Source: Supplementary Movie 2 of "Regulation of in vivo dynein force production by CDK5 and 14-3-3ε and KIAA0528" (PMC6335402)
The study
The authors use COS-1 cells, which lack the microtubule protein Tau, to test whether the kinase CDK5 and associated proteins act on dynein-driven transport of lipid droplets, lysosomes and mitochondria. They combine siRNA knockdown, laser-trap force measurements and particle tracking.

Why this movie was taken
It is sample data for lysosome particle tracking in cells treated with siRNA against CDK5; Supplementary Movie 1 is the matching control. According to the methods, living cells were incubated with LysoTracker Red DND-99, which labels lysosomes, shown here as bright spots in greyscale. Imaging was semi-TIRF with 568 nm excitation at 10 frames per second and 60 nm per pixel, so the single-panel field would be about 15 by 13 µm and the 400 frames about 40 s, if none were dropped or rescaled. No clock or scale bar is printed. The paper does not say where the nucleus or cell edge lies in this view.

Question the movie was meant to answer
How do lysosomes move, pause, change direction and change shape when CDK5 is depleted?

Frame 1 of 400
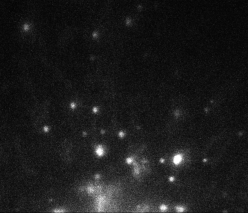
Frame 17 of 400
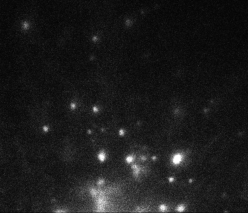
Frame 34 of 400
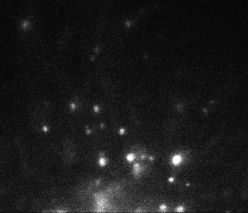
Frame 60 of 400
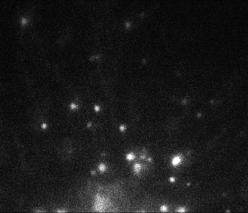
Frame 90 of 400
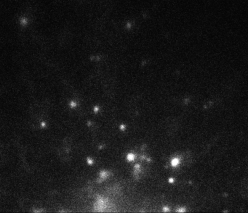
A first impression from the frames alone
Two lysosomes about 36 s apart occupy the same pause site on one line. Seen: at the start a small lysosome waits about 1.6 µm from the brightest lysosome and then runs toward the lower field. Much later another appears farther out (about frame 297), comes inward in steps, and slows at almost exactly that first waiting place by frames 388-400 (within about 0.1 µm by eye). The notes mention the shared line but not the shared stopping point. Inference: a persistent obstacle or anchor on the track, such as a microtubule crossing or ER contact, could stop successive lysosomes and set pauses by place rather than by motor state. Coincidence is possible with two visits, and the movie ends before a full dwell is seen.

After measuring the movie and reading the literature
Shared lysosome stopping place not shown
Two lysosomes come within about a tenth of a micrometre of one spot nearly 40 seconds apart, but only the second slows there, so the movie does not show a shared stopping place.

What could not be tested comes first. Neither microtubules nor ER are labelled, so nothing here can show why a lysosome pauses. There are two visits to one site in one cell, and each is cut off by an end of the movie.

The first reader saw one small lysosome wait to the right of the brightest one and leave, and a later one stop at the same place. The closeness is real: the first lysosome's frame-1 position lies 74 nm from where the second ends, though drift of up to about a pixel (60 nm) makes that soft. The second does slow, to about 0.03 µm/s, after an earlier pause at frames 311-353.

The shared pause fails because only one of the two lysosomes slows there. The first travels 136 nm in the first two frame intervals and 235 nm by frame 7; its speed before the fast run never falls below 0.39 µm/s. Its slower stretch is a turn about 0.15 µm from the second's final position. Its recorded entry comes from another direction, although its later run continues the second one's path. A dwell before recording cannot be ruled out.

Is the closeness surprising? Somewhat less than it looks. Excluding its final pause, 52% of the second lysosome's path lies within 0.1 µm of a slow point, but only 20% under a stricter definition nearer its final speed. That second number counts against a confident verdict of chance. Over whole movies, 13 pairs of pauses by different tracks fell within 0.15 µm against 13.5 expected in the knockdown movie, and 30 against 24.5 (p=0.20) in the control. At 0.25 µm the control leans towards reuse (p=0.10). In simulation the test found strong site use but missed it when a quarter of pauses were site-bound. Weak reuse remains open.

My best account, about 75%, is chance closeness on adjoining tracks; a local obstacle gets about 15%. A single lysosome returning is unlikely: the first fades near (193,181) and the second grows from a dim signal near (222,142), with no path seen between them, but identity is not continuous.

The source paper plots pause duration, run length and direction after pauses; I found no pause positions. Place-set pausing is already known: endolysosomes pause at microtubule intersections (PMC5482975), cargos jam at intersections in COS-7 cells (PMC10645962), and lysosomes stall at dendritic actin patches (PMC6669925). Even the favourable reading would add one weak example and nothing established as new.

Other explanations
(1) Persistent obstacle or anchor (crossing, ER contact), about 15%. For: positions within 0.1 µm; A turns close by, as a track switch might look; B decelerates there; strict slow coverage only 20%. Against: A does not stop; slow points differ by about 0.15 µm; no detected excess of repeat pauses. Mechanism untested.
(2) A dwelt there before frame 1, about 10%, overlapping rival 1. For: unrecorded. Against: already 0.68 µm/s at the start.
(3) One lysosome returning, under 5%. For: A's track is lost after about frame 182 and identity is not continuous, so it is not strictly excluded. Against: A is last secure near (193,181); B grows from a dim signal near (222,142), seen weakly and intermittently from about frame 225, with no path linking them.
(4) Imaging artefact, under 2%: no frozen frames; drift of about 1 px could alter the separation but not A's 235 nm move by frame 7.

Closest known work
PMC5482975 (opened), nearest: endolysosomes pause at microtubule intersections when size is comparable to microtubule spacing; it cites Bálint et al. 2013, whose original was not found. Same: place-set endolysosome pausing. Differs: microtubules imaged; here not.
PMC10645962 (opened): COS-7 cargo-density maps, dense spots at microtubule intersections and traffic jams. Same: shared tracks and place-dependent stalling. Differs: many unlabelled cargos over long times.
PMC6669925 (opened): dendritic lysosomes stall at actin patches, tested against shifted masks. Differs: neurons, labelled actin.
PMC8316374 (opened in passages): SNX19 tethers endolysosomes to ER and lowers motility. Same: ER anchor idea. Differs: no repeat use of one site seen in the passages read.
Left as new: nothing established.

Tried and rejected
Pause-reuse map at 0.10, 0.15, 0.25 µm: knockdown 5 vs 6.2, 13 vs 13.5, 29 vs 29.5 (p 0.71, 0.54, 0.53); control 11 vs 11.2, 30 vs 24.5, 73 vs 60.7 (p 0.55, 0.20, 0.10). Simulated positive control: detects strong but not weak site use. Own figure of 61% slow coverage withdrawn as partly circular; replaced by 52% (loose) and 20% (strict). Kymograph for third visitors: none seen. Local drift landmarks: none usable. B's relaxation fit describes slowing only; elastic tethering was not tested.

